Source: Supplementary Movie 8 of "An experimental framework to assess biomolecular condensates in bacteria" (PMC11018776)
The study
The authors express fluorescently tagged proteins in living Escherichia coli and use several imaging assays to examine the nature of the foci they form.

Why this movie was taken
It is part of the tests of how foci respond to changed conditions, here temperature. E. coli MG1665 (strain name as printed) carry plasmids for mCherry fusions, induced with 200 µM IPTG for 2 h, washed into medium with glucose and no inducer, kept on ice (about 4 °C) for 1 h, then put on an agarose pad in a stage-top incubator set to 37 °C. Four panels, left to right: cI, a truncated, mutated lambda repressor used as the insoluble-aggregate control; SL and LL, PopTag fusions with a short (6 amino acid) or long (78 amino acid) linker, used as condensate controls; and McdB, a cyanobacterial carboxysome-positioning protein, the protein of interest. Blue is phase contrast; red appears to be mCherry, showing where the fusion protein is. Wide-field images, one per minute for 30 min; printed clock in h:min. Scale bar 1 µm according to the caption.

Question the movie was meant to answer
Does the distribution of each protein within the cell change after the shift to 37 °C, and do the four proteins differ?

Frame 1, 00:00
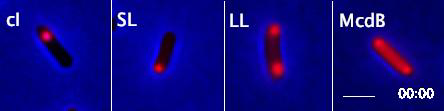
Each E. coli cell here carries a fixed-size pool of one mCherry fusion, since washing out the inducer should have largely stopped new synthesis. What can change is how that pool divides between a focus and the cytoplasm. A condensate is a dense phase exchanging molecules with a dilute phase near its saturation concentration, so if warming weakens the attractions between molecules, the focus should shrink and the cytoplasm brighten. A misfolded aggregate, held by near-irreversible contacts, should stay put unless chaperones dismantle it. In E. coli, the nucleoid generally excludes large assemblies, which explains why foci gather at poles without needing a polar anchor.

At the start of imaging at 37 °C, after the cold hold, all four proteins are focal, but they partition differently. cI is packed into one focus near a pole, with almost no mCherry signal elsewhere, as expected for an insoluble aggregate. SL has one polar focus above a faint cytoplasmic pool. LL occupies both poles, with a clearer pool between them. McdB also concentrates at both poles, yet much of it already fills the cytoplasm, suggesting a higher saturation concentration or simply more protein; display scaling may differ between panels. McdB therefore probably has the least stable foci.

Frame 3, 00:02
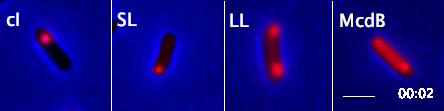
Protein has probably begun to move from dense phase to cytoplasm in three of the four cells within two minutes. SL's cytoplasmic pool rises from about a tenth to a seventh of its focus brightness, and LL's mid-cell from about a quarter to almost a third of its poles. McdB's excess over mid-cell falls from about 30% to 10% at one pole, while the other pole keeps its focus. cI alone gains no measurable cytoplasmic pool. LL lost a little sharpness, so part of its change may be blur. Each panel appears scaled to its own brightest point, so only the balance within a cell can be read, not its total mCherry.

In E. coli, a freely diffusing cytoplasmic protein of this size generally crosses the cell within seconds. A shift over minutes therefore more likely follows the gradual warming of pad and cells, or slow release from the dense phase. Soluble mCherry finishing its chromophore maturation could also raise a pool, so release is the likelier reading but not yet the only one.

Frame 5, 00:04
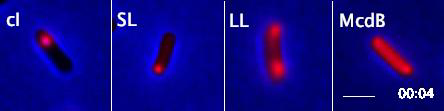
McdB has a dense phase that now stands out at only one pole. That focus is still 20–30% brighter than mid-cell at 00:03–00:04, whereas the opposite pole stays within about 10%. Warming probably raises McdB's saturation concentration, so the weaker focus gives up its molecules first; with so much McdB already dilute, a modest shift could erase its contrast. The loss at that pole has persisted since 00:01, which makes passing defocus a poorer explanation. The cell has lengthened by only about 2%, so dilution by growth cannot account for it.

SL and LL keep their polar foci, but both cytoplasms continue to gain signal relative to them: SL's pool reaches about a sixth of its focus, and LL's mid-cell about two fifths of its poles. A condensate can lose some material and still survive, if the saturation concentration rises but stays below the total protein concentration. cI shows no such pool, consistent with contacts that rarely break.

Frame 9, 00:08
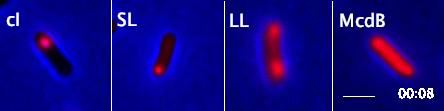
McdB is losing its remaining two-phase contrast: the surviving polar focus is still over 20% brighter than mid-cell at 00:05, but within 10% by 00:06 and almost level at 00:08. The abrupt loss fits a saturation threshold crossed as the cell warms, after which dense-phase McdB joins the cytoplasmic pool. Redistribution should conserve total mCherry. The apparent brightening and flicker of the whole cell need not mean more protein, because the display follows the brightest point and a fading focus lifts everything else. A weak residual focus remains possible.

SL and LL respond in the same direction without losing their foci. Since the start, SL's pool has doubled to about a fifth of its focus brightness, and LL's mid-cell has doubled to about half that of its poles. LL's rise exceeds what even strong blurring of its first image would give. Both probably retain enough protein to stay above saturation. cI still has no measurable pool, so warming already separates the PopTag proteins from the aggregate, in degree of release if not in loss of foci.

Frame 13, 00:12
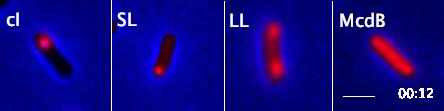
McdB stays mostly dispersed, but it has probably not fully dissolved. The pole that held the last distinct focus is about 8–14% brighter than mid-cell at 00:09–00:10 and still about 7% brighter at 00:12. That faint excess could be a small residual dense phase rather than a focus re-forming. Near the saturation threshold, little material would remain condensed, so small focus changes could hide or exaggerate it. The dip and recovery of the whole-cell signal after 00:08 carry little meaning, since brightness is shown relative to whichever point is brightest.

SL and LL slow their release. SL's pool settles at about a fifth of its focus brightness, and LL's mid-cell holds near half that of its poles. This would follow if the cells are approaching the incubator temperature and the dense and dilute phases are coming into balance; a stationary focus can still exchange molecules continuously, which these images cannot reveal. cI remains compact with no measurable cytoplasmic pool.

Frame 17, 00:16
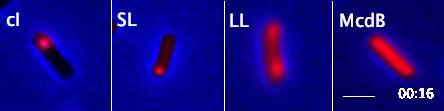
McdB loses its last polar excess and approaches a single-phase state. One pole is still about 5–7% brighter than mid-cell at 00:13 and 00:15, but the cell is level from pole to pole at 00:16. The gradual loss makes passing defocus a poorer explanation and fits a pool now near or below its saturation concentration at 37 °C.

Growth has begun. The cI, LL and McdB cells are about 6–9% longer than at the start and the SL cell about 3%, so metabolism has recovered from the cold. This dilutes each fusion slightly, but McdB had lost most of its contrast by 00:08, when its cell was only about 4% longer, so dilution is unlikely to be the main cause.

cI shows no sign of being dismantled by chaperones, as it still has no measurable cytoplasmic pool. SL keeps a steady partition between focus and pool. LL's mid-cell rises again, to over half the brightness of its stronger pole, so LL probably continues to release protein while SL does not.

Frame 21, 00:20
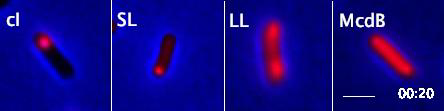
SL, cI and McdB hold their distributions from 00:16 to 00:20, while LL still shifts slowly. By 20 minutes the cells have probably reached incubator temperature. SL's partition is steady, so its PopTag attractions probably keep the saturation concentration at 37 °C below the amount of protein present. LL's mid-cell edges up to nearly 60% of its stronger pole, which could be continued release or dilution, since this cell is now about 8% longer than at the start.

LL's weaker polar focus regains brightness, from about 86% to 96% of the stronger one. Tilt or focus could do this, as could exchange between poles through the cytoplasm, but neither focus grows by consuming the other. In a fluid condensate, coarsening would eventually favour one; the nucleoid probably blocks fusion between poles, and exchange may be too slow or too balanced to show here.

McdB fills its cell almost evenly, with no distinct focus re-forming. cI remains one body in a cytoplasm without measurable signal, so chaperones have not visibly released it.

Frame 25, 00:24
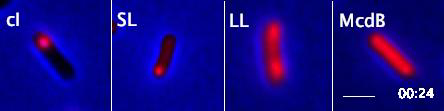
SL and McdB are close to steady between 00:20 and 00:24, and LL continues its slow change. SL's pool creeps up by about two hundredths of its focus brightness, too little to call further release. LL's mid-cell rises from about 59% to 64% of its stronger pole while both foci persist. cI still gains no measurable pool.

McdB fills its cell, with the poles now level with mid-cell or slightly dimmer, as expected for soluble protein in a tapering rod. The signal remains readable, which argues against near-complete destruction of the fusion; dispersal into the cytoplasm fits better, although the relative display would conceal a partial loss. Proteolytic clipping that freed mCherry from McdB could also give a diffuse signal. Re-cooling would help: intact McdB should condense again if temperature sets its saturation concentration, whereas freed mCherry should not.

Growth is now appreciable: the McdB cell is about 15% longer than at the start, cI 12%, LL 10% and SL 5%, at similar width. Without new synthesis, LL and McdB would be diluted by around a tenth, which pushes toward dissolution but is small beside LL's more than doubled mid-cell share.

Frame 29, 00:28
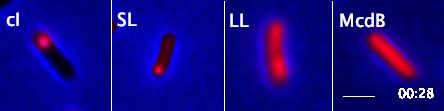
SL holds a steady partition, while LL's mid-cell pool climbs to about 70% of its stronger pole by 00:28. LL's weaker focus also fades at 00:28, relative to both the stronger pole and mid-cell. It dipped similarly near 00:15 and recovered, so that sudden fading may be focus or tilt; the longer rise of mid-cell relative to the stronger pole is harder to dismiss and probably reflects release, helped by slow dilution.

SL's focus coexists with a pool that is larger than at the start but no longer rising. A dense phase that has come into balance with its dilute phase at a new temperature would behave this way. A soluble or clipped fraction could coexist with the focus, but would need to have grown to explain the earlier rise. cI still shows no such pool, as expected if its molecules rarely escape.

McdB stays dispersed while its cell keeps growing, now about 17% longer than at the start. With one cell per protein and unmatched amounts, the differences could reflect concentration as well as the strength of self-association.

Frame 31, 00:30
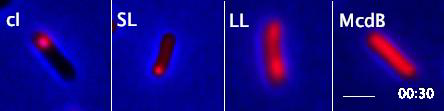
LL still holds a dense phase at both poles after half an hour at 37 °C. Its weaker focus fades further at 00:29 and partly recovers by 00:30, consistent with a focus or tilt change, but mid-cell remains near two thirds of the stronger pole's brightness. SL and cI keep their foci, and McdB stays spread through its cell.

In these cells, then, McdB, LL and SL all shift toward the cytoplasm, to different extents. McdB loses its foci, mostly within the first ten minutes; LL's mid-cell rises from about a quarter to two thirds of its stronger pole; SL's pool rises from about a tenth to a quarter of its focus. Only cI shows no measurable release. Self-association is probably weakest for McdB at this concentration and stronger for SL than LL. Temperature may not act alone: warmed cells with glucose resume growth, and could shift cytoplasmic pH, to which McdB condensates are sensitive in vitro (PMC10554743).

The foci of McdB, and to a lesser degree the PopTag proteins, therefore behave as reversible assemblies. Persistence of a focus does not by itself identify an aggregate; the absence of any growing pool is more telling. A matched cell kept cold would help confirm that temperature was the trigger.

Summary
Each E. coli cell divides its mCherry fusion between a focus and the cytoplasm. If the focus is a condensate, warming can raise the saturation concentration and release molecules; an aggregate should hold them. At 00:00 cI forms one compact body with no measurable cytoplasmic pool, SL has one polar focus over a faint pool, and LL and McdB are enriched at both poles. McdB already has much protein between its poles. One McdB pole loses most of its excess by 00:02; the other stays over 20% brighter than mid-cell until 00:05, is nearly level by 00:08, keeps a faint excess for several more minutes, and is even with mid-cell by 00:16.

SL and LL keep their foci but also shift. SL's pool rises from about a tenth to a fifth of its focus brightness in eight minutes, then to about a quarter. LL's mid-cell rises from about a quarter of its stronger pole to half by 00:08 and two thirds by 00:30. cI gains no pool. Each panel appears scaled to its own brightest point, so these balances are readable but total mCherry is not. By 00:28 the McdB, cI and LL cells are about 12–18% longer, and SL about 5%.

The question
Yes for the cells shown: the four proteins differ. McdB goes from two polar enrichments to an almost even fill. LL and SL keep foci while their cytoplasmic share grows, LL far more than SL. cI does not visibly redistribute. The order of response is therefore McdB, LL, SL, then cI, with cI the only one behaving as though its molecules do not leave. Blur alone does not explain LL: strongly blurring its first image raises mid-cell to only about two fifths of the pole, and its phase outline stays equally sharp after 00:02. New synthesis or chromophore maturation in the cytoplasm could contribute to the pools. One cell per protein, unmatched expression and no cell kept cold leave cause and generality open.

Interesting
The cI body coincides with a bright spot in phase contrast, whereas the SL focus lies over a dark cell body. The cI aggregate may be dense and refractile, like an inclusion body; cI cells in the companion elongation movie also show bright spots at their foci. I am fairly sure of the coincidence; quantitative phase imaging would test the cause.

LL starts with a larger pool than SL and releases more. A longer linker could weaken cohesion: doubling the linker of the parent protein PopZ raised its saturation concentration and made condensates more fluid in human cells (PMC9512792). My confidence is moderate that LL releases more here, low that the linker is why, because amounts are unmatched. Many cells at matched concentrations, with FRAP and re-cooling, would test it.

Growth resumes during the movie, and the SL cell grows least. Dilution would push proteins toward saturation, but McdB lost most of its contrast when its cell was only about 4% longer, so it is unlikely to be the main cause. In the companion elongation movie, LL cells were diffuse at 03:30 while McdB foci remained, the reverse of the order here. This hints that McdB is unusually sensitive to temperature or physiology rather than to dilution; my confidence is low. Warming cells whose growth is blocked would test it.

